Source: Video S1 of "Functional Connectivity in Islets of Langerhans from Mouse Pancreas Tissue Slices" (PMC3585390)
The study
The authors image calcium in many cells at once in islets within acute pancreas tissue slices (140 µm) from NMRI mice, and use the correlations between cells' signals to build networks of beta cells.

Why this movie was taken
It shows the raw calcium signal across one islet cross-section. The slice is loaded with the calcium dye Oregon Green 488 BAPTA-1 (brighter when calcium rises) and imaged by confocal microscopy in a single optical section about 4 µm thick. Fluorescence is shown in false colour; the colour key is not given, but blue is presumably low and red to white high. Dye loading varies between cells, and not all cells are beta cells. The bath holds 6 mM glucose, except while a red dot marks 12 mM. On-screen labels (LG1, ON, HG, OFF, LG2) mark the authors' analysis windows; LG means low and HG high glucose. Images were acquired every 2 s; the described recording lasts about 33 min, but the movie's exact frame spacing is not stated. No clock or scale bar is visible in the frames checked.

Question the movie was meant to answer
Does the calcium signal of the islet cells change with glucose concentration, and if so how, when and where?

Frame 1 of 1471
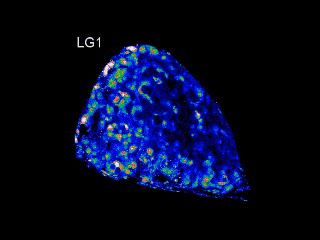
The islet is resting in 6 mM glucose, a level at which most mouse beta cells are expected to be electrically quiet. In rodent islets, beta cells fill most of the core, while alpha and delta cells lie mainly toward the mantle. Beta cells sense glucose by metabolising it: rising ATP/ADP closes KATP channels, the membrane depolarises, voltage-gated channels admit calcium, and calcium triggers insulin exocytosis. Connexin 36 gap junctions pass current between neighbouring beta cells, so their calcium oscillations can run together or travel as waves. The step to 12 mM will test whether, where and in what order cells switch on, and the return to 6 mM whether they switch off.

Now, in LG1, Oregon Green signal is low across most of the section, which fits closed calcium channels. Scattered single cells and small clusters are much brighter, especially along one flank of the mantle and in the tissue beside it. Some could be alpha or delta cells, which can be active at this glucose, but heavy dye loading or damage at the edge would look the same. The dark gaps are probably capillaries or poorly loaded cells. One frame gives only a baseline; changes within each cell will be the real evidence.

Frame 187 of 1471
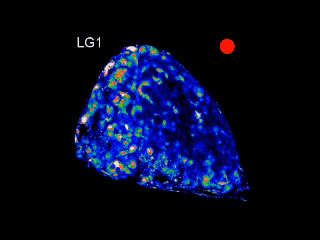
The islet has been given its stimulus but has not yet answered it. The 12 mM glucose period begins at about frame 115, yet the average Oregon Green signal stays flat from there to the end of the interval. Most beta cells are therefore probably still below the threshold for calcium entry. A lag is expected: glucose must fill the bath, diffuse into the slice and be metabolised before enough KATP channels close. In NMRI slices at 12 mM the median delay is about 145 s (PMC8988149).

Resting activity is already present. Two bright cells in the lower flank flicker rapidly before the step and at much the same rate after it, and a cell at the lower edge of the core fires sharp, separate spikes. Activity at 6 mM would suit an alpha or delta cell, though cell type is unmarked. Around frame 100, before the step, cells in the lower core brighten and then subside, so this was spontaneous. After the step, only a few neighbours near the far edge show a small rise. A slow, broad brightening of the interior with dimming of the rim is more likely focus drift than calcium.

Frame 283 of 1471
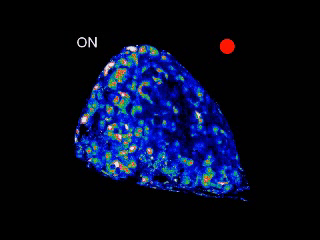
The islet answers 12 mM glucose, and much of it begins to answer together. A first local stir comes near frame 220, when cells along the inner border of the bright flank and a few in the dim half brighten for some 30 frames and settle again, probably a patch of cells reaching threshold early. At frame 265 calcium rises at the tapered end and in outer cells of the lower flank; by 268 it is up across the lower flank, its inner border, patches of the dim half and a cell at the apex; by 271 it has partly fallen back. This looks like one pulse spreading up from the lower side of the islet, as expected if depolarisation passes between cells through connexin 36, although three-frame sampling gives its path only coarsely.

The signal then climbs again in the same cells, and it is still rising at the end. If the movie spans the described 33 min, the pulse comes a little over 3 min after the step. The core and upper flank lag, so closure of KATP channels has probably not yet gone far enough there.

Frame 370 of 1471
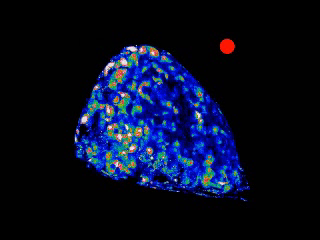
The islet completes its switch-on, and most responding cells do so almost together. Oregon Green climbs steeply to about frame 295 and then levels off, in the lower flank, its inner border, the dim half and the apex alike. In nine of ten responders the half-rise falls between about frames 271 and 307, within roughly 50 s if the movie spans 33 min. Lower-flank and tapered-end cells lead and the apex comes last by about 15 frames. Probably KATP closure brings many cells close to threshold at once, and connexin 36 lets the first to fire pull in the rest.

A plateau follows, on which cells across the islet begin to oscillate together about every 9 frames. Such fast oscillations are taken to reflect bursts of electrical activity (PMC8021717). A minority join late: an upper-flank cell near the apex jumps up within about 10 frames around frame 320, and another flank cell climbs after 350. The brightest upper-flank cells make almost no step, so they may be poorly responsive, heavily loaded or not beta cells.

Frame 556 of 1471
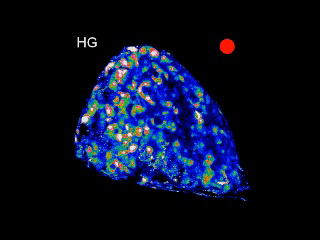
The islet is in its plateau at 12 mM glucose, and about half its cells now oscillate as one. Their calcium rises and falls together, about every 9 frames at first and nearer 12 by the end, or about 12 to 16 s if the movie spans 33 min. The rhythm runs through the inner flank border, core, dim half, tapered end and apex; it was absent before the response, so it is not simply noise. Each beat is probably a burst of action potentials shared through connexin 36. Cells that seem to waver singly, such as the pair near the far edge, mostly follow this common beat.

The beat has a repeatable order: the lower flank leads, then the tapered end, with core and apex later by about 2 to 3 frames. Line-by-line scanning could create part of that lag, but the two lower regions lie at the same height and still differ, so waves are likely. In other slices at 12 mM, calcium waves do cross the islet (PMC3855743). The upper flank and curved group mainly climb slowly; rim and lower margin dim meanwhile, so part of that climb is probably focus drift.

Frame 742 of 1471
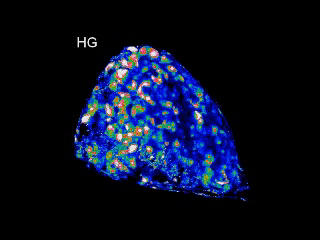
The islet stays fully active although its stimulus has been withdrawn. The red dot disappears at about frame 565, so the bath is returning to 6 mM glucose, yet the shared oscillation continues without weakening, still in about half the cells and now about every 13 frames. The HG label marks only the analysis window. Glucose must wash out of the slice and ATP/ADP must fall before enough KATP channels reopen to end the bursts, so a delayed switch-off is expected.

The lower flank still leads each beat, and the apex still follows the core, so the order of recruitment has survived the glucose change. That suggests it depends on lasting differences in excitability or coupling rather than on where glucose first arrives. A slower swing rides on the beat: dim-half cells near the far edge and tapered end sink together around frames 600 to 635 and recover by about 670. This is probably a metabolic or other slow modulation of bursting. The upper flank and curved group keep brightening, but since the rim fades at the same time, slow focus change probably contributes.

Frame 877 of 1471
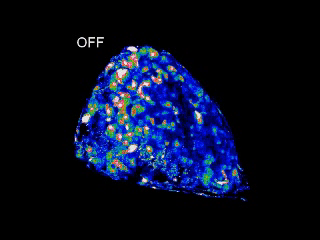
The islet switches off, and its responding cells do so together. The shared beat continues past the end of the HG window and Oregon Green reaches its highest level near frame 815, as OFF opens. The last clear beats come by about 850; then calcium falls across the inner flank border, core, dim half, tapered end and apex. In nine of ten cells that fall, the half-fall lies between about frames 853 and 874, a narrower spread than at switch-on. That is nearly 300 frames after glucose was lowered, or about 6.5 min if the movie spans 33 min; in NMRI slices the median delay to the last oscillation after 12 mM is 373 s (PMC8988149).

ATP/ADP has probably fallen enough for KATP channels to reopen, ending the bursts and letting pumps clear calcium. Quiet neighbours then hold one another down through connexin 36, which would sharpen the ending. Much of the curved group and upper flank stays bright, and a single cell at the inner flank brightens strongly while those around it fall. Bleaching cannot explain so sudden and shared a drop.

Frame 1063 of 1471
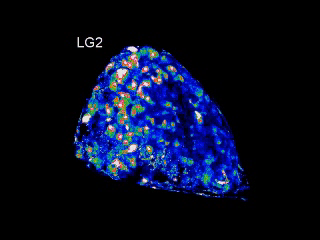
The islet has gone quiet in 6 mM glucose. The fall finishes by about frame 900, and the fast beat that joined half the cells is gone. Many dim-half cells return close to the level they had before stimulation, as expected if reopened KATP channels hold their membranes below threshold.

What remains is local. An upper-flank cell near the apex flares around frame 940 and subsides, while the lower-flank cells keep their fast flicker. As LG2 opens, the lower-margin group, a small neighbouring cell and a pair near the far edge brighten together, with a few lower-flank cells. Their shared timing suggests weak coordination of cells close to threshold, though most cells between them do not follow.

One core cell behaves differently: around frame 938 it loses most of its signal within a few frames and never recovers in this interval. So abrupt and lasting a drop looks more like dye loss from a damaged cell than repolarisation. The tissue at the tapered end slides slightly between about frames 990 and 1040, so brightness changes there in that period cannot be read as calcium.

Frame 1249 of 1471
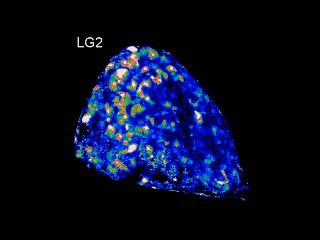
The islet keeps quiet in 6 mM glucose except for slow bouts that small groups of cells share. The pair near the far edge fades by about frame 1125, then rises again near 1160 together with cells in the lower core and others along the dim half; by 1249 most have subsided. Each bout lasts tens of frames, far longer than a beat of the glucose plateau, and some peaks nearly match plateau height. Several cells drifting near threshold probably fire for a while as a local cluster, linked by connexin 36, before KATP conductance pulls them back. The rest of the islet does not join, so the bout does not spread.

The lower-margin group stays up at first and then fades. An upper-flank cell pulses on its own slow schedule, near 1100 and again near 1200. A core-side cell brightens to near background level again, while its touching partner barely changes; that partner changed little throughout, so heavy dye loading or another cell type is more likely than lost coupling. A small cell at the lower margin drops abruptly near frame 1110 and stays low, probably by losing dye. The lower-flank flicker continues.

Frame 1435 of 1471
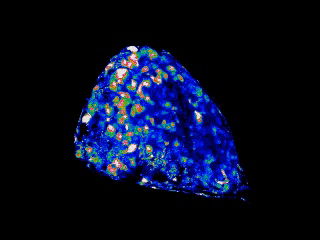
The islet remains mostly quiet in 6 mM glucose, and its clearest fast activity is in the lower flank. There a bright cell flickers continually, at a rate within the range it has shown since before the stimulus. A cell touching it is only partly in step, and it swells to its own peak at the end of the interval. The bright cell is therefore better read as glucose-independent activity than as a beta cell slow to switch off; it could be an alpha or delta cell, or a damaged or spontaneously active beta cell. A common local input could align the pair as well as coupling could.

A few cells still have slow bouts. The lower-margin group brightens once more near frame 1290 and subsides, an upper-flank cell peaks near 1340, and one at the core side of the flank peaks near 1280 and again near 1385. These timings differ, and the shared bouts seen among dim-half cells in the previous interval do not recur clearly. KATP conductance probably holds most beta cells below threshold. LG2 closes at about frame 1350 with no change in behaviour.

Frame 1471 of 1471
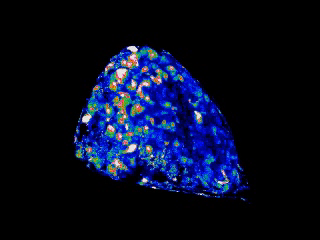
The islet ends the recording mostly quiet in 6 mM glucose. The bright lower-flank cell keeps flickering, several times within this short interval, as it has done in every glucose condition. Its touching partner sinks from its recent peak and stays dimmer, so any coupling between them is at best loose. No common beat returns, and most other cells hold level.

Across the movie, 12 mM glucose switched many cells on nearly together after a delay, set about half of them oscillating in a common beat, and left that beat running for nearly 300 frames after glucose was lowered. Switch-off was then as shared as switch-on. This fits KATP channels setting excitability through metabolism, with connexin 36 probably binding the cells' bursts together once enough are near threshold; when it was over, only small clusters fired. The steady brightness left in the upper flank and curved group grew slowly rather than with the shared steps, while the lower margin and outer rim faded. It therefore looks more like a slow change of focus or tilt than lasting calcium entry.

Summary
Beta cells turn glucose into calcium by metabolism: ATP/ADP rises, KATP channels close, the membrane depolarises and calcium enters. Connexin 36 can spread this excitation between neighbours. Times are frame numbers; if the movie spans the described 33 min, a frame is about 1.35 s.

In 6 mM glucose, most cells were quiet, apart from a few spontaneously active ones. The 12 mM period ran from about 115 to 565. A first shared pulse rose from the lower side of the islet at 265–268, and most responders then switched on between 271 and 307. About half the cells oscillated together, every 9 frames at first and every 12–13 later, with the lower flank leading and the apex last. The beat outlasted the stimulus by nearly 300 frames; calcium then fell together, with half-falls at 853–874. Afterwards activity was local: slow bouts in small clusters near 1060 and 1160, and a lower-flank flicker seen throughout.

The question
Yes, calcium changes with glucose. It rises after about 170 frames, oscillates as a shared rhythm through the inner flank border, core, dim half, tapered end and apex, and falls about 300 frames after glucose is lowered. The rhythm is in about half the cells on the plateau and essentially none before or after. Other work on NMRI slices at 12 mM found median delays of 145 s on and 373 s off (PMC8988149), against roughly 230 s and 380 s here, the latter to the last beats. Dim-half cells near the far edge are cleanest: low, up near 285, down near 860, then close to baseline.

Limits: one glucose step, no control, unmarked cell types, and slow focus drift that makes steady brightness unreliable. The movie was checked every third frame, so faster rhythms could be missed; part of the top-to-bottom lag could come from line scanning.

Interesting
1. The lower flank leads both the switch-on and the later beat, and keeps leading after glucose is lowered. It may hold the most excitable cells, or be better placed in the coupled network. Confidence is moderate in the order, low in the cause. Faster imaging, rotated scanning, and connexin 36 knockout slices would test it.

2. Switch-off is tighter than switch-on: about 20 frames against 36 for nine of ten responding cells. Cells already coupled in a common beat may fail together, whereas at switch-on each must first reach threshold; the spread of local glucose arrival is another explanation. Confidence is moderate. Repeated steps, with and without gap-junction block, would distinguish these.

3. A few cells ignore glucose: lower-flank cells flicker, and one at the lower core spikes, from start to end. They may be alpha or delta cells, or damaged beta cells. Confidence is high in the behaviour, low in identity. Insulin, glucagon and somatostatin staining after imaging would settle it.

